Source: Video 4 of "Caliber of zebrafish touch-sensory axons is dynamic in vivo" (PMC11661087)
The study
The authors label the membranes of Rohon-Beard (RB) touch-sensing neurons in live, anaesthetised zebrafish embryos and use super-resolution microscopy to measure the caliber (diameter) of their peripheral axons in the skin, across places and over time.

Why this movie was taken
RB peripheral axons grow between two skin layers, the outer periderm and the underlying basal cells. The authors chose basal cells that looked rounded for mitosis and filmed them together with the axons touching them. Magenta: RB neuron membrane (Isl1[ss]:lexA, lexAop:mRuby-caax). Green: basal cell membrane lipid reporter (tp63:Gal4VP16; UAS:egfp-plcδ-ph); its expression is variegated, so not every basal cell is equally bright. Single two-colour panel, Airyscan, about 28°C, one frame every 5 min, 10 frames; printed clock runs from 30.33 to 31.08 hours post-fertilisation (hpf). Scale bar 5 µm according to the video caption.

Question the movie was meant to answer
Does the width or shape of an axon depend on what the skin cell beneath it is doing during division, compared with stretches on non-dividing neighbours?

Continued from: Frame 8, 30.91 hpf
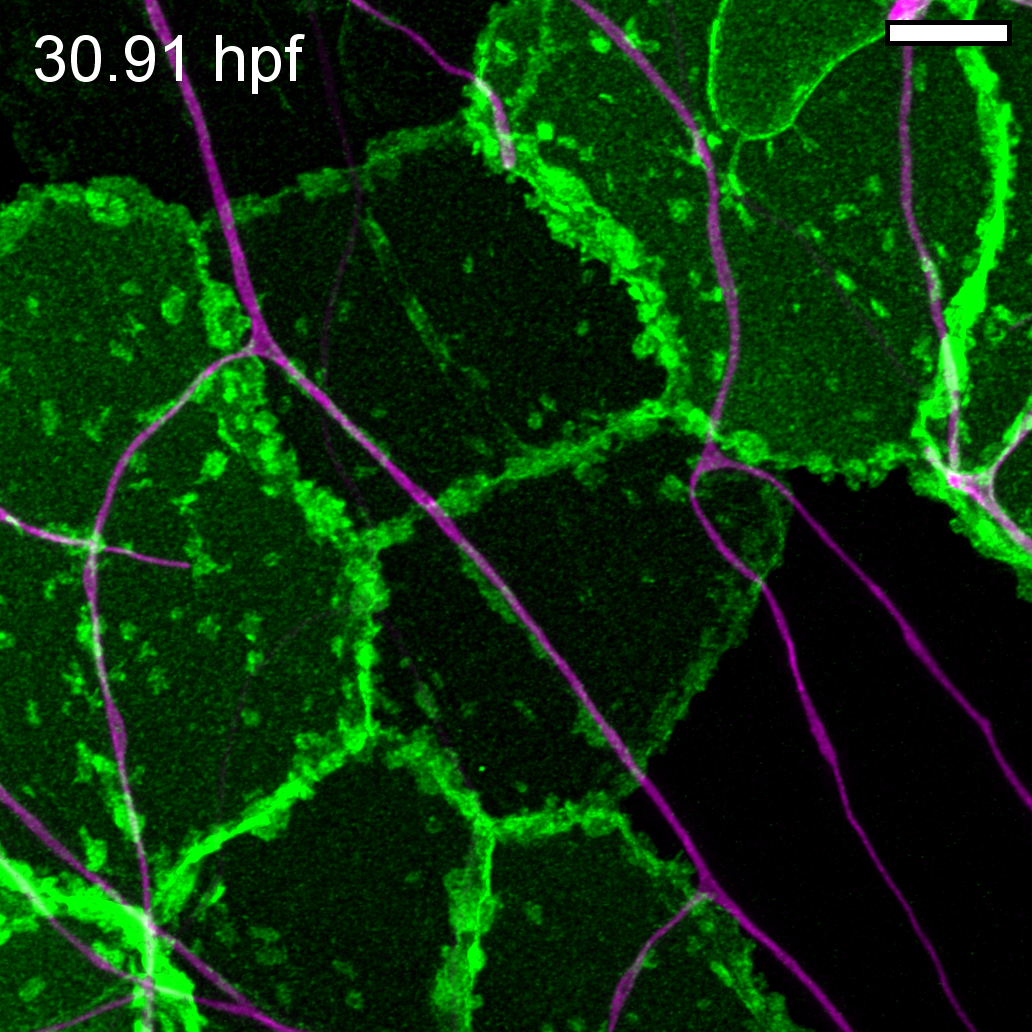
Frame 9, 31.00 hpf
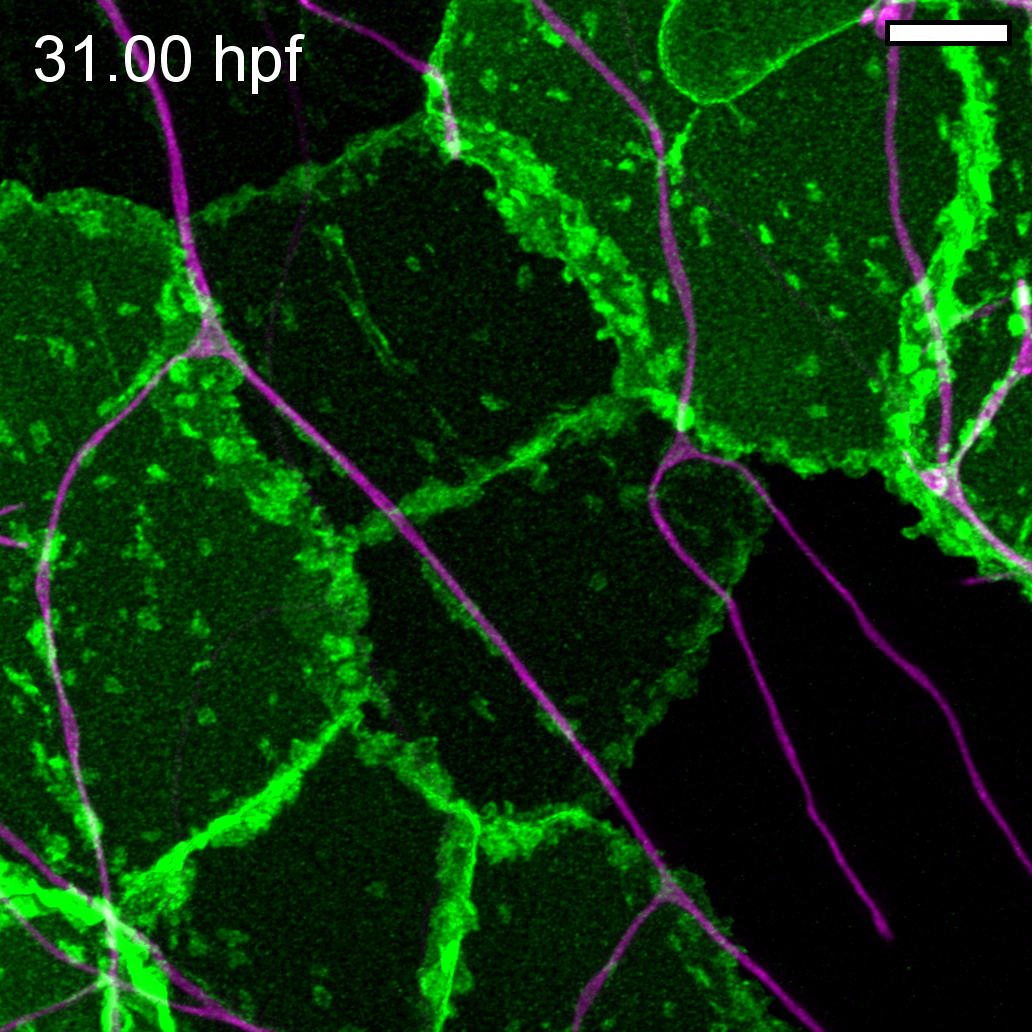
Axon tips are still probing the skin and reversing direction, with the largest changes away from the daughters. The branch over reporter-negative territory, which had grown out of the field, withdraws at least 4 µm and ends in a blunt tip, its second advance-and-retreat cycle. Over the non-dividing left neighbour, a tip that had crossed another axon withdraws about 5 µm and no longer reaches it, leaving a short forked end. This could be contact-induced repulsion, but it did not retreat when they first touched. Such fast shortening probably reflects cytoskeletal collapse outpacing renewed growth.

The daughters keep their settled shapes; small border shifts are within the whole-tissue drift and distortion. The crossing axon remains continuous. Its swelling at their border is smoother but still about 0.55–0.6 µm wide, against about 0.4 µm on either side. The short axon holds its length.

The upper daughter's membrane line changes little now: its remaining upper part, still two thin parallel edges, persists. These could be the sides of a fold or, more plausibly, a groove around an unlabelled axon.

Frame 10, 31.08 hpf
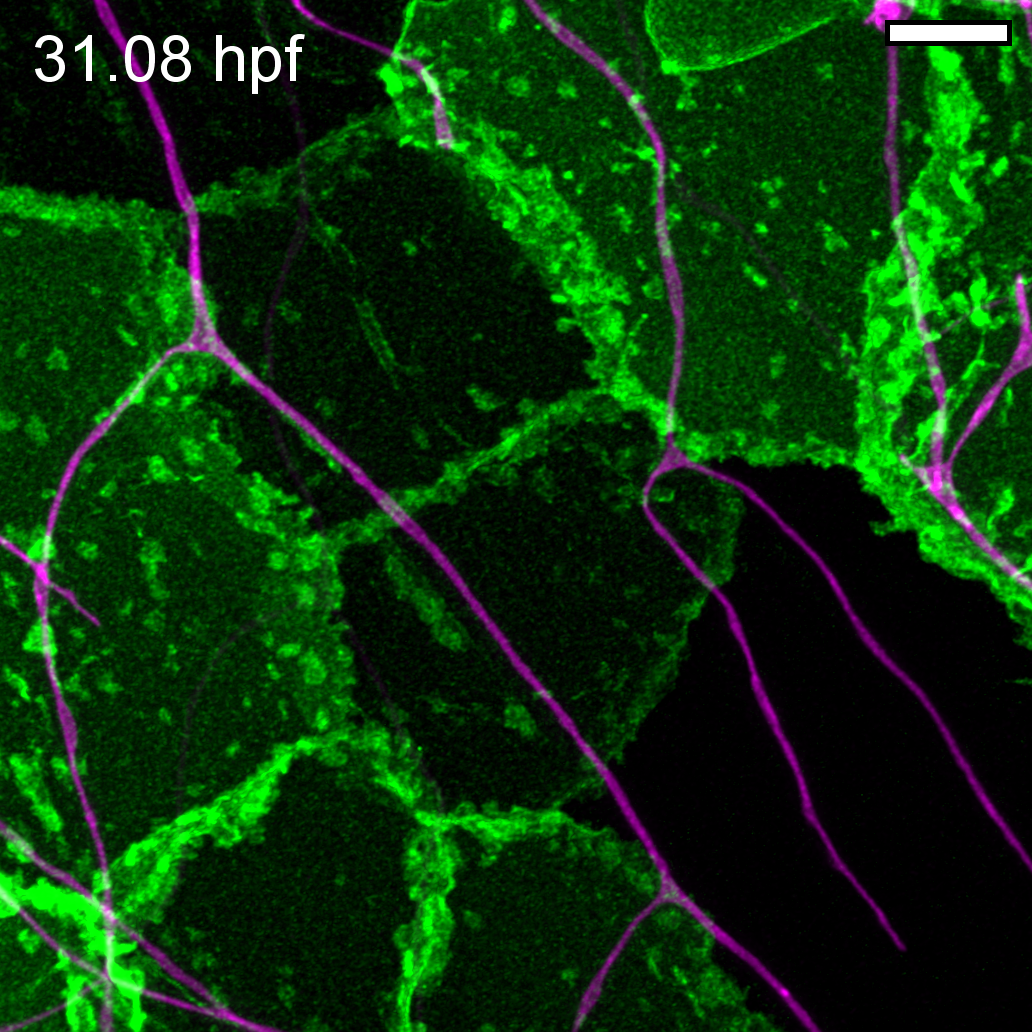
Exploring axon tips, rather than the daughters, again make the clearest change. Over the non-dividing left neighbour, the withdrawn branch regrows about 4–5 µm and crosses the other axon again. This weakens the contact-repulsion idea: the tip can cross that axon repeatedly, so the retreat looks more like ordinary probing. Over reporter-negative territory, the branch tip advances by less than 1 µm and becomes finer, probably restarting growth, while the short axon essentially holds its length.

The basal sheet is displaced by about 1–1.5 µm while axon branch points barely move, and the lower daughter's reporter-rich stripe lies beside the crossing axon once more. This repeats the offset at 30.75 hpf and most likely reflects motion between colour captures, not sliding.

The crossing axon remains continuous and nearly straight. Its border swelling, about 0.6 µm wide, is similar to one over the non-dividing left neighbour and was there before division. Over both daughters the axon is about 0.4 µm wide, thinner and more even than over the rounded cell and now matching its stretch beyond them. Division therefore bent this axon transiently and was accompanied by modest thinning, whose cause one example cannot settle.

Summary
Touch-sensing axons lie on a mosaic of living skin cells, so a basal cell that divides beneath them can pull on them. At 30.33 hpf the central basal cell was rounded, with one bright axon crossing it and a dim one along its rim. It lengthened by 30.41 hpf and furrowed deeply by 30.50 hpf, probably through actomyosin contraction. The furrow bent the crossing axon inward by about 2.5 µm, drew in the dim axon's fork by a similar distance and pulled in a branch point on the opposite flank.

By 30.58 hpf the daughters had closed their border and begun to relax. The crossing axon and opposite branch point rebounded over the next 5–15 min, as expected for elastic coupling, but the dim axon's fork recovered only partly. From 30.75 hpf the daughters were largely settled. Their displacements relative to the axons at 30.75 and 31.08 hpf probably reflect motion between colour captures.

Axon tips meanwhile explored independently. One over the non-dividing left neighbour withdrew about 3.5 µm as the furrow formed, and the largest later advances and withdrawals were also over non-dividing or reporter-negative territory. The crossing axon stayed continuous throughout.

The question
The movie answers this partly. Axon shape does depend on the division, mostly briefly: the crossing axon had no bend at the future furrow at 30.33–30.41 hpf, bent there at 30.50, and relaxed to a shallow bow from 30.58. The same axon's stretches beyond the cell were not bent this way.

Width also changed locally. Over the rounded cell the axon was uneven and mostly 0.45–0.55 µm wide; at 30.50 hpf it was 0.35–0.4 µm over the daughters, and about 0.4 µm at the end. Its stretch beyond the cell stayed near 0.35–0.4 µm. The thickening at the new border was not made by division: a swelling lay there at 30.33 hpf, about 0.8 µm wide, and gradually flattened to about 0.6 µm. The thinning coincides with division, but blur over the rounded cell could exaggerate it, and axons in another movie of this study change local width by a quarter or more within minutes. One division cannot separate cause from coincidence.

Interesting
1. *Contact membrane survives division.* Reporter-rich stripes lie under the crossing axon in both daughters from 30.50 hpf, while it is bent, and are exposed by the offsets at 30.75 and 31.08 hpf. PI(4,5)P2-rich contacts are therefore probably retained. I am fairly confident of the match, less so of the mechanism. A straight stripe without labelled axon may mark an unlabelled one. Faster simultaneous colour capture and a second, lipid-independent membrane marker, plus labelling of all axons, would test both.

2. *A membrane lobe withdraws over the upper-right neighbour.* A U-shaped outline there shortens by roughly 14 µm between 30.33 and 31.08 hpf, most quickly around 30.58 hpf, leaving fine strands at axons. Its brighter interior suggests an overlapping lobe of another labelled cell, perhaps retracting as neighbours rearrange. The withdrawal is clear, but its identity is uncertain. Multicolour mosaic labelling and z-sections would identify the owner.

3. *An axon ending leaves the dividing cell.* The short axon shrinks from several micrometres inside the cell to its edge by 30.66 hpf, fastest just after furrowing. Division might weaken its adhesion, but tips elsewhere also withdraw, so confidence is low. Many tips over dividing and resting cells should be compared, with division blocked as a control.

